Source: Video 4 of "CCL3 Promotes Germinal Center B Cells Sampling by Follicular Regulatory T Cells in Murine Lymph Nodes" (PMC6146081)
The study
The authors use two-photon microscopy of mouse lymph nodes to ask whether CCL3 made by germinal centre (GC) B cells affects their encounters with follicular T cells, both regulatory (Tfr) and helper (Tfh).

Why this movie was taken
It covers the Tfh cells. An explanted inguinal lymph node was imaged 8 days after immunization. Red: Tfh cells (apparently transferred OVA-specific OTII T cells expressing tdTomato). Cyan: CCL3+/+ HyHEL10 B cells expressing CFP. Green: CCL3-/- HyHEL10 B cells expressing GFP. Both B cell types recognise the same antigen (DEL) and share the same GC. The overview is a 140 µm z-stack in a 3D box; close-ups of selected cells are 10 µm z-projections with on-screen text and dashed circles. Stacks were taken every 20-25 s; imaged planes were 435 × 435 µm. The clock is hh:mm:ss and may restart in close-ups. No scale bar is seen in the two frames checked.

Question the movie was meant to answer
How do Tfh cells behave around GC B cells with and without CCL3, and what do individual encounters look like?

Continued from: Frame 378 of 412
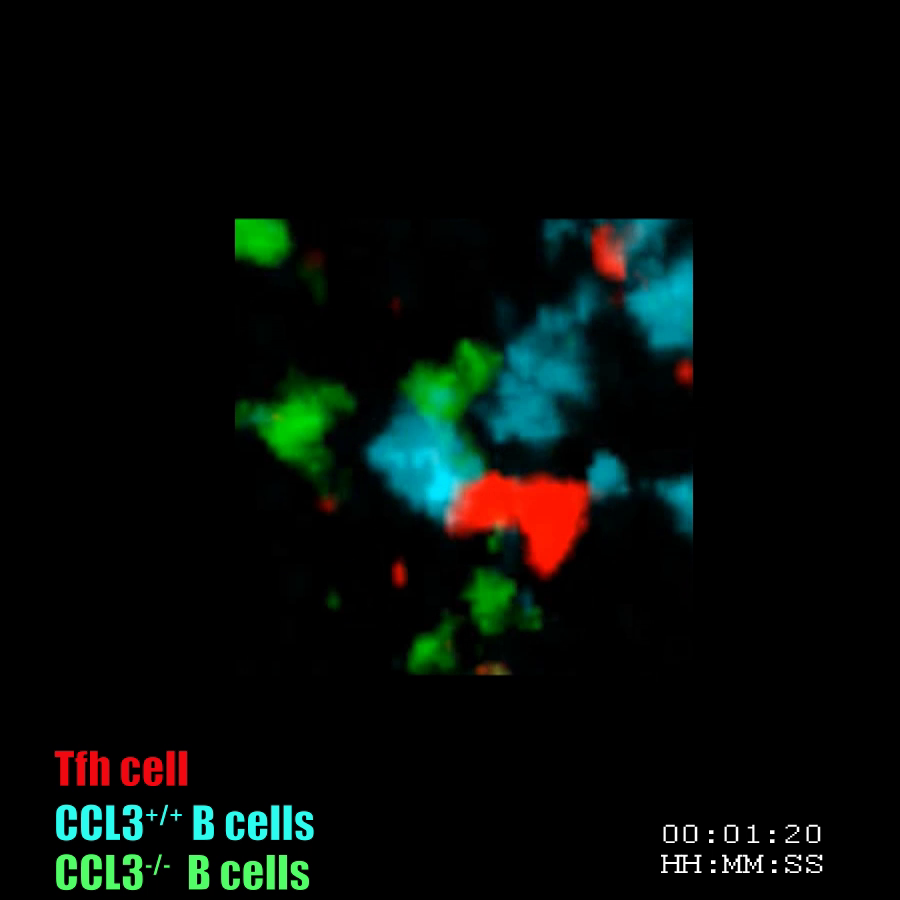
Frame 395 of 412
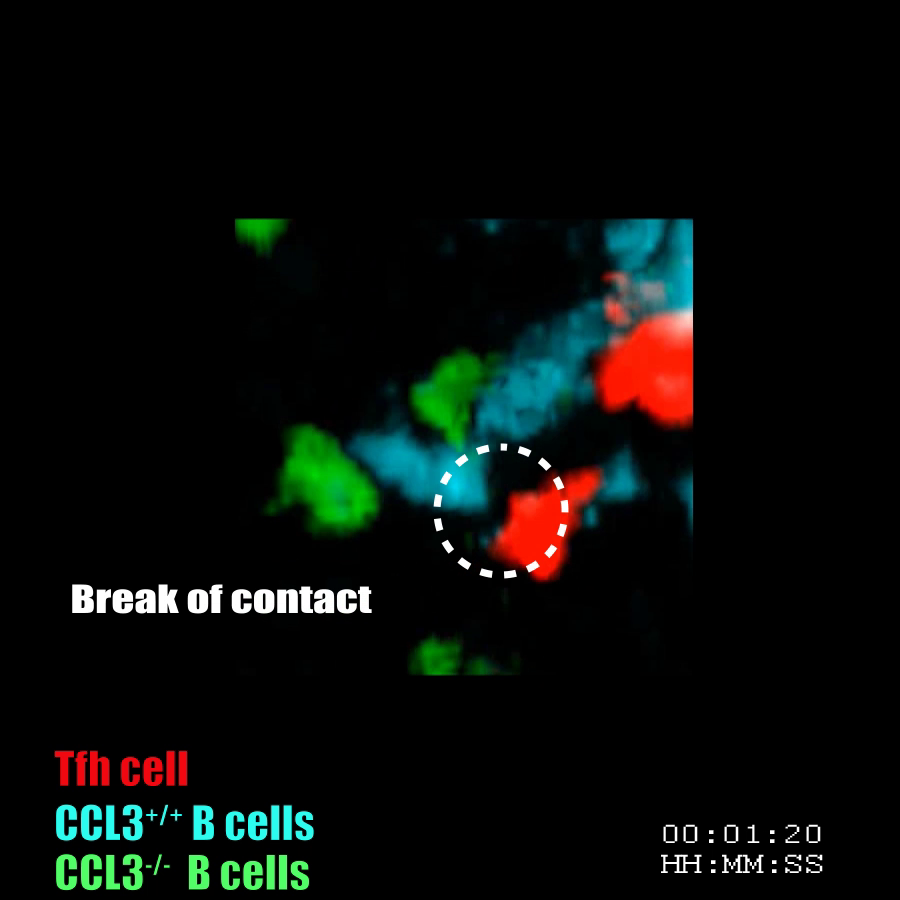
The Tfh cell lets go of its CCL3+/+ partner in the next stack, ending a contact of roughly 80 to 100 seconds; the clock still reads 1:20. Its rear, which had overlapped the B cell, has pulled in, and the body is more compact beyond a narrow gap. The B cell has stretched its near end toward the departing cell, so release came mainly from the Tfh side. Myosin-driven contraction of the uropod as adhesions give way would do this. No tether is visible, unlike the end of the long contact, which suggests weaker adhesion, though a link outside the slice could be missed.

The Tfh cell now points a tapered front at the small CCL3+/+ profile, nearly touching it, as expected of a scanning cell. Two CCL3-/- B cells adjoin the abandoned B cell, one by a thin process. Nearby, a large Tfh cell, of which probably only fragments were in the slice one stack earlier, now lies against other wild-type cells, so Tfh traffic continues. Whether help was delivered is unknown.

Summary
In this germinal centre, Tfh cells crawl among antigen-presenting B cells, and contacts allow peptide recognition and delivery of help, though neither is measured here. Over nearly 25 minutes of overview, both B cell genotypes and the Tfh cells exchange neighbours while the cluster keeps its place, so individual motility coexists with retention, probably guided by CXCL13.

In the first close-up, a Tfh cell reaches a CCL3+/+ B cell, spreads, thins to a tenuous link by 1:20, then broadens its interface and stays compact and nearly still from 2:40 to 3:40. It later crawls around its partner (7:00-7:20), probes neighbours while anchored (8:00-9:40), stretches a tether (10:00-10:20) and separates just after 10:40. Overall this looks more like a mobile junction than an arrested synapse.

In the second, another Tfh cell touches a CCL3+/+ B cell, spreads by 0:20, crosses it and releases within roughly 80-100 seconds, as in scanning. Adhesion, displayed peptide or T cell state could explain the difference.

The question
The movie answers this partly. It shows what individual encounters look like: a long, mobile contact of nearly eleven minutes (frames 133-281) and a brief one (frames 327-395), with contact more plausible in thin projections than in the overview. It does not establish what CCL3 does. Both featured partners are CCL3+/+, so there is no matched CCL3-/- close-up, and the duration difference arises without a genotype difference. Tfh cells also overlap CCL3-/- B cells, briefly in the close-ups (frames 181-204, 226-245, 352). In the overview, though, Tfh signal stays on or beside one CCL3-/- B cell for about six minutes (frames 58-76); if that is one real pair, it exceeds the authors' five-minute line for a long contact. The overview (frames 2-76) shows no obvious gathering around either genotype. Stacking and selected examples prevent comparing frequency, duration or attraction; that needs tracked, unselected contacts.

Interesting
First, the long-contact Tfh cell appears to hold one B cell while touching CCL3-/- neighbours (frames 195, 226-245). One T cell might compare peptide or share help among competitors. I am moderately sure of the probing, less of true contact. Membrane labels, faster three-dimensional imaging and a T cell calcium reporter would test it.

Second, as the long pair separates, the Tfh tail meets a process drawn from a CCL3-/- B cell (frames 262-280). Adhesion may transfer to a bystander, or the B cell may be following. Confidence is low to moderate; imaging beyond 10:40 with LFA-1 blockade or SAP-deficient T cells could help.

Third, in both examples overlap with the partner peaks early, at 0:40, and has shrunk to about a third (long) or a ninth (short) by 1:20, after which one Tfh cell stays and the other leaves (frames 154-195, 352-395). This could be an early commitment checkpoint. Confidence is low, with two examples and a second Tfh cell adding to the overlap in the long one; many tracked contacts, calcium imaging and varied DEL-OVA loading would test it.

